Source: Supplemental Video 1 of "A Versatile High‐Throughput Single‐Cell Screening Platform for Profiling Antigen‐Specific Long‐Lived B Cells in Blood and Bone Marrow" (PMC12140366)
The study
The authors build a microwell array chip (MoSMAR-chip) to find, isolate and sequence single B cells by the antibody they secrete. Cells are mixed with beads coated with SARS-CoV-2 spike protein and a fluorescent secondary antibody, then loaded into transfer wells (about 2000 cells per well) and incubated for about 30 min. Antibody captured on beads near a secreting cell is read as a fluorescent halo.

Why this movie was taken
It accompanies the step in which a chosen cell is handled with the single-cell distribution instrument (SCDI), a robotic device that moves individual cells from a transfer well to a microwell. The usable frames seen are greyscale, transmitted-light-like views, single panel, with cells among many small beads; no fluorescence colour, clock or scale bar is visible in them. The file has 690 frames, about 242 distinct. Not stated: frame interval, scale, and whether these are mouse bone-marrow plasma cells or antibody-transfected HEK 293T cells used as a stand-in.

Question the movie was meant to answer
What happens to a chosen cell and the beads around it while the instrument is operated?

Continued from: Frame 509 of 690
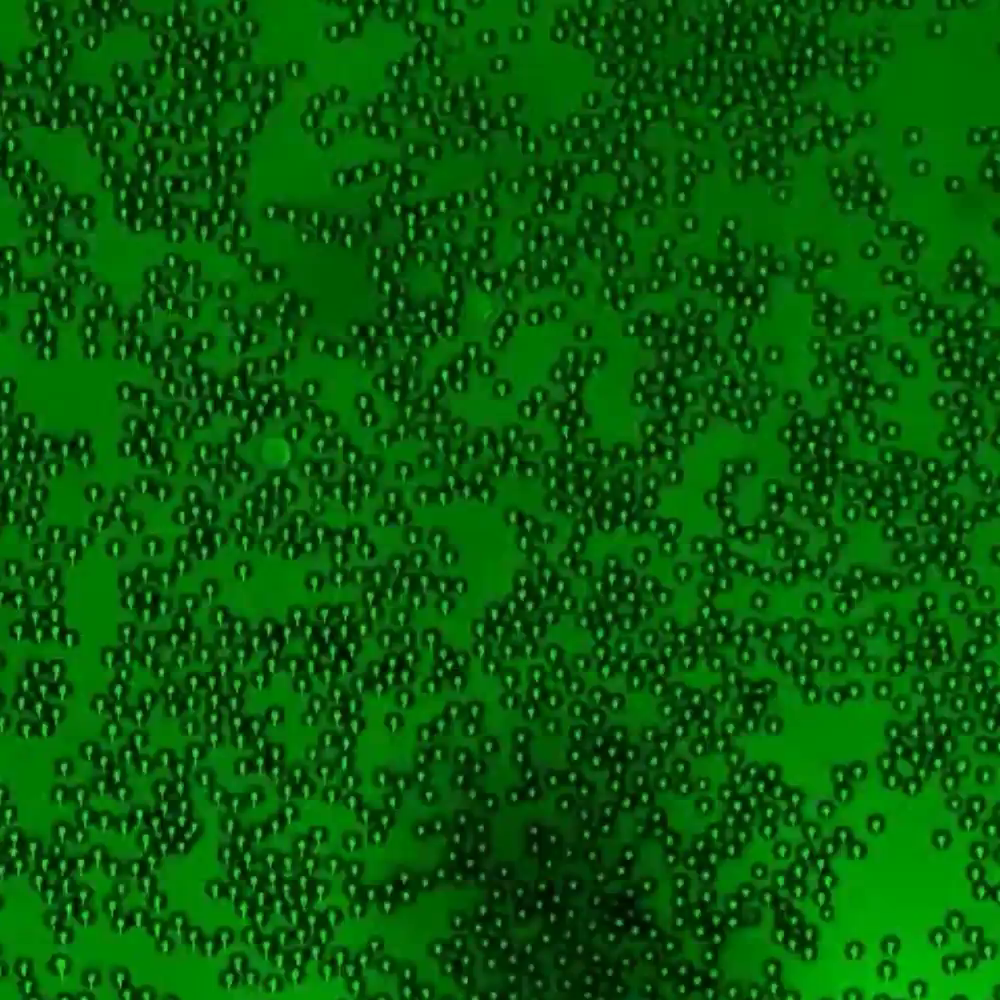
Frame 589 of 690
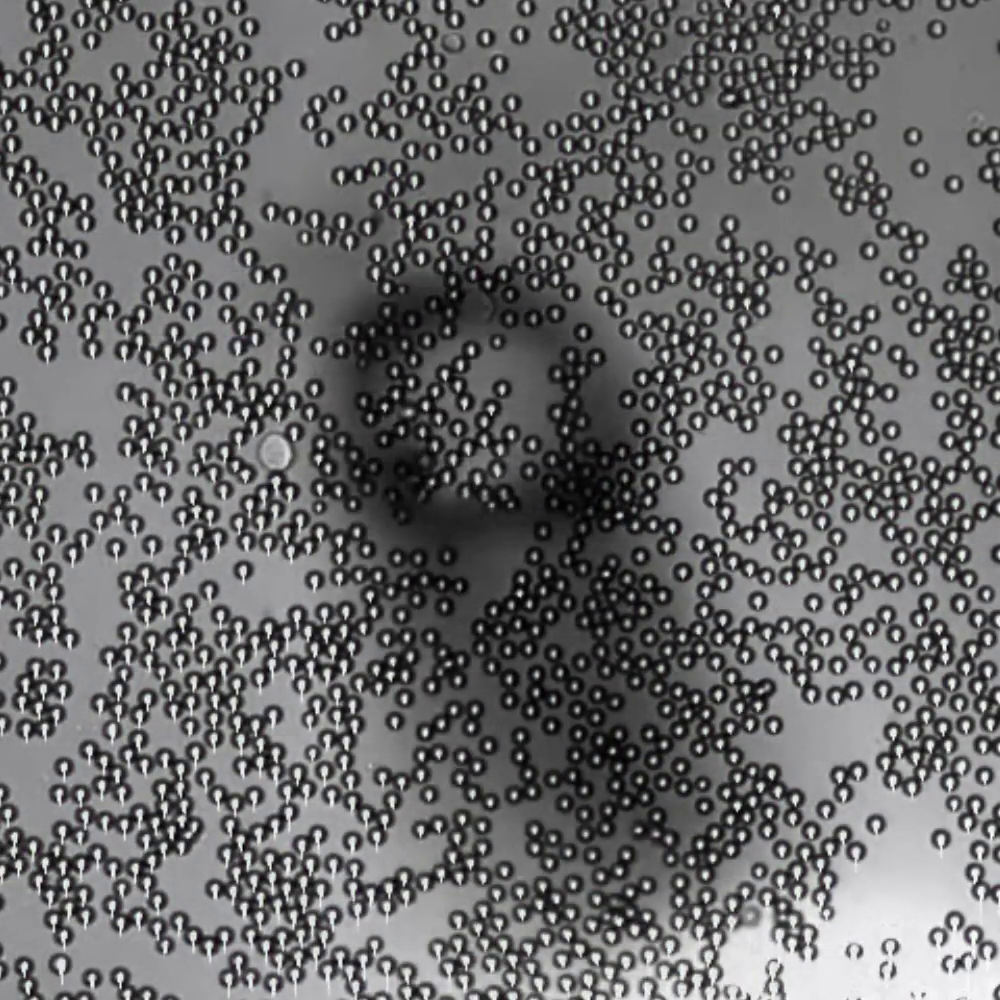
The second secretor is now the likely target, but it has not been picked up: it is still in place, faint, under the edge of the hollow tip. It looked round and compact again before the tip arrived, so its faintness here is probably shading by the rim. The broad dark area advanced with the tip, so it was the tool's shadow. The tip came down between the two cells, its rim becoming distinct, then shifted toward the secretor and blurred, probably by lifting slightly. This resembles the first group, where alignment preceded capture.

Beads beneath the mouth were partly rearranged, leaving a small gap beside the crowded rim, whereas most outside held their positions. Brief contact or local flow would do this; sustained suction should have emptied the mouth, as in the first pickup. The smooth cell, just outside the rim, stays round and unmoved, so it withstood this disturbance without visible rupture.

The halo beads may still be beside the secretor, but transmitted light cannot show their antibody or the cell's viability.

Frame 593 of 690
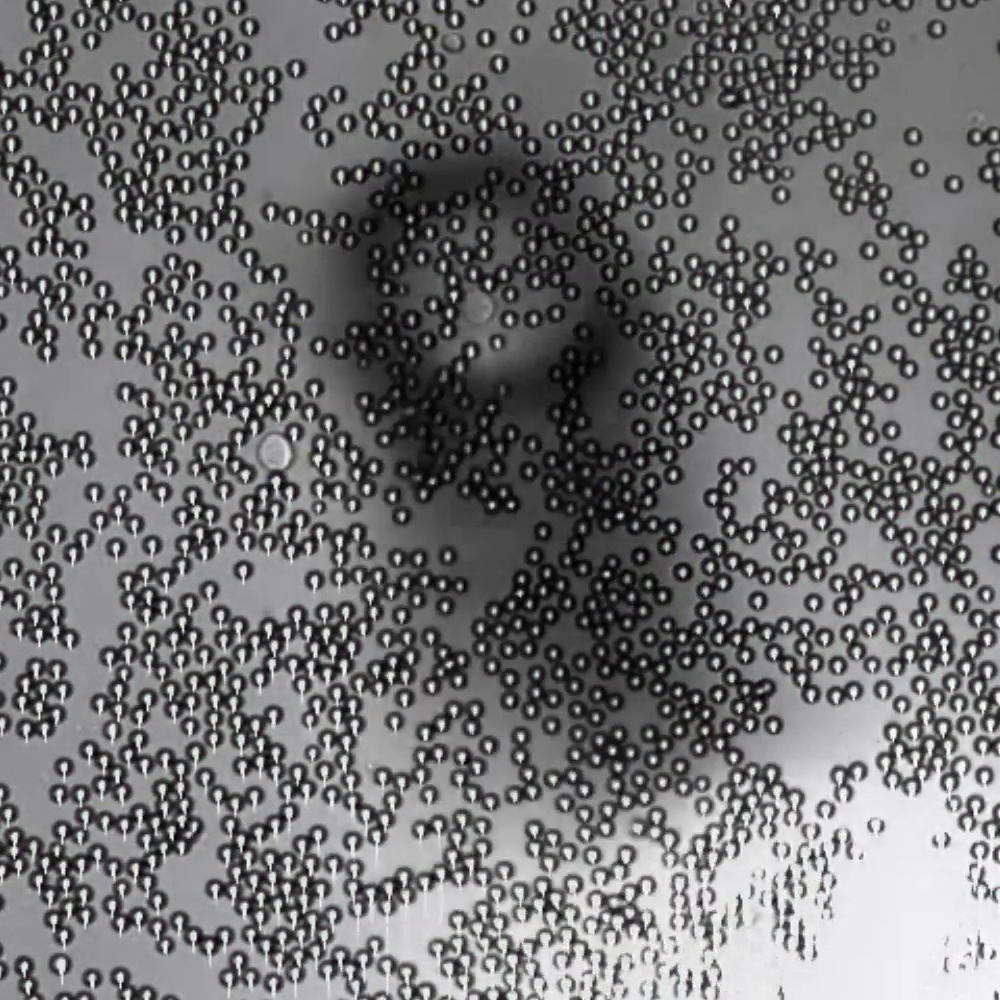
The second secretor is now enclosed by the tip, but it has not been aspirated. Within a few frames the tip swept toward it, slowing as its mouth came to surround the cell, while the cell stayed where it was. The beads under the mouth also kept their places and the rim stayed blurred, so the tip probably hovers above the layer and draws little fluid. Sustained suction emptied the mouth in the first pickup; here it remains full, which fits alignment before capture.

Seen through the open mouth rather than the dark rim, the cell is again round and compact. No rupture is visible, although transmitted light cannot confirm viability.

The beads crowded by the earlier descent stay clumped where the rim had been, so that contact left a lasting mark. The smooth cell remains round and unmoved. Beads lost on the far side are hidden by glare, not removed.

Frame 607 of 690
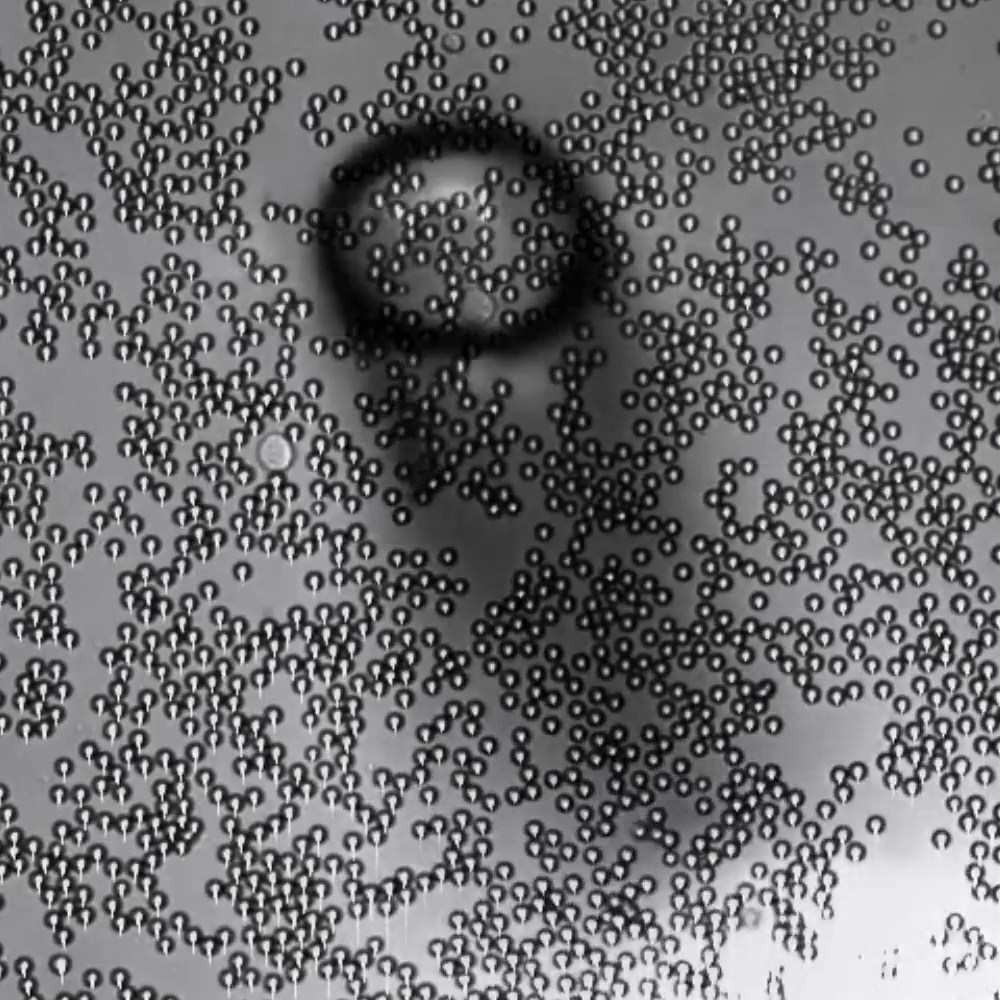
The granular target is now enclosed by a tip that has come down close to the bead layer, but it has not been drawn up. After a small sideways shift the tip paused, then its blurred rim sharpened into a dark ring late in the interval, which indicates descent. The cell stayed in place, round and just inside the rim, and the beads around it largely kept their pattern. The approach therefore pushed little fluid across the floor, and suction strong enough to empty the mouth, as in the first pickup, has not begun.

The cell briefly looked brighter, but the bright patch then crossed neighbouring beads, so this was light through the tip rather than a change in the cell. The smooth cell outside remains unmoved, and the earlier bead clump persists. Beads are reappearing where glare has receded, which supports the view that they were never removed. Whether the target is intact and still secreting cannot be read here.

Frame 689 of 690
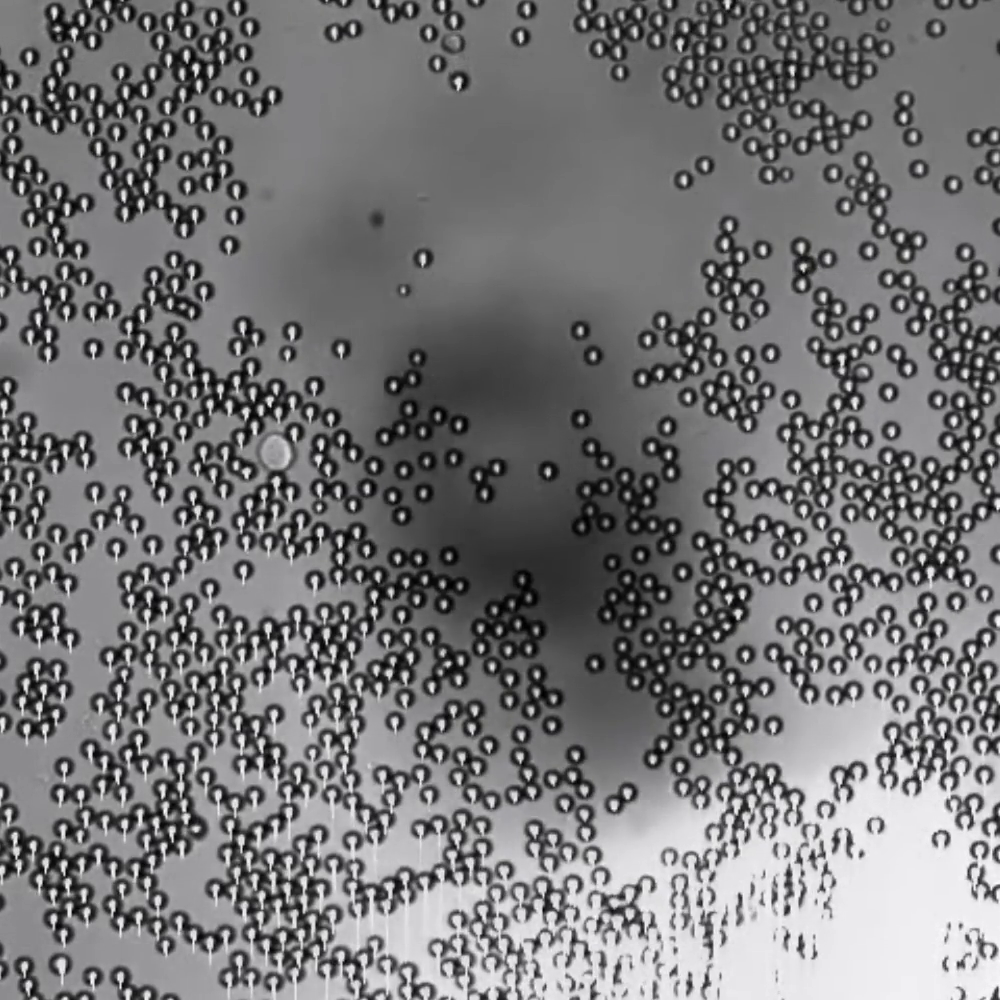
The second secretor has left the floor, most likely aspirated with many of the beads around it. Once the tip was in sharp focus, the full mouth lost about four fifths of its beads within a few frames. The edge of the cell still showed beside the rim's notch at that moment and was gone just afterwards, so this cell too lagged behind most of its beads, as in the first pickup. Slower flow near the rim or weak adhesion could explain the delay.

Beads outside the rim thinned on every side, the nearest ones almost as fast as those inside and the farther ones more slowly, and the earlier clump went too, partly past the notch. Loss slowed as the tip blurred and rose away.

With the rim gone, the floor is in view, and no cell remains in a bare patch wider than the mouth. This is stronger evidence for capture than the first pickup gave, and no burst or debris suggests rupture, but passage up the tip, delivery and survival are unseen.

The smooth cell, about one and a third mouth widths from the tip's centre, stays round and in place, probably because drag falls off with distance and it may adhere weakly. Capture thus looks selective among visible cells, not beads. The secretor's halo beads probably left with it.

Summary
The assay links antibody specificity to a living cell: antibody diffuses away from the cell, spike-coated beads nearby capture it, and labelled secondary antibody makes those beads glow. Two cell groups appear. In the first, a pale, irregular cell had a broken halo of about half a dozen beads (frames 71-119), while a granular cell touching beads had none. A hollow tip descended beside the granular cell (by 257), moved to the secretor (265), and beads and secretor left the floor by 319. After the cut at 347, a rounded granular cell showed a similar halo (423-479); its smooth neighbour did not. Following an uninformative optical interval (493-499) like the one that ended the first fluorescence view, the same field returned (509). The tip enclosed this second secretor (593-607), which was gone by 689.

Neither halo visibly grew, so both probably formed during incubation, though much of the first fluorescence stretch is a held image and neither view is long enough to measure secretion.

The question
The movie answers this partly. The chosen cell stays in place while the tip aligns, then leaves the floor with most beads beneath the mouth, probably by aspiration. In both pickups most beads went first and the cell followed within several frames. Its halo beads probably go too, while beads just outside are dragged inward or thinned out on every side. Non-target cells remain. In the first group the granular cell was displaced by about a quarter of its width with its bead neighbours and later moved back, and the smooth cell did not move; in the second the smooth cell stayed put. Frames 265-319 show the first removal, and 607-689 the second more clearly, with a bare patch where the target had been. The cells' passage up the tip, delivery to a microwell, viability and continued secretion are never shown.

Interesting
First, cell appearance did not predict secretion. The first halo surrounded a pale, irregular cell about 1.4 times as wide as its smooth neighbour, the second a compact granular one, and a granular cell in group one was dark. The pale cell could be a stressed secretor or a dying cell leaking antibody. I am confident of the contrast, but not of its cause. A viability dye, with and without a secretion blocker such as brefeldin A, would help separate these.

Second, both halos were broken rings, and missing beads do not explain the gaps. In each group some beads on or beside the secretor were dimmer than beads farther out. Uneven spike coating, beads that settled late, stacked beads out of focus or polarised release are all possible. I am fairly confident of the dim close beads, but not of the reason. Imaging the same cell over a dense, uniform bead layer, refocused through its height, would test this.

Third, isolated bright signals lay outside both halos. In the first group, the ring coincides with a small pale body that lacks a bead's dark rim, so it is more likely a labelled cell fragment than an ordinary bead; a brighter body was cut off by the field's edge. The faint spot in the second group could be a bead that bound antibody during mixing, a possible source of false positives, or debris. My confidence is low. Time-lapse imaging from loading, with secretor-free controls, would tell.

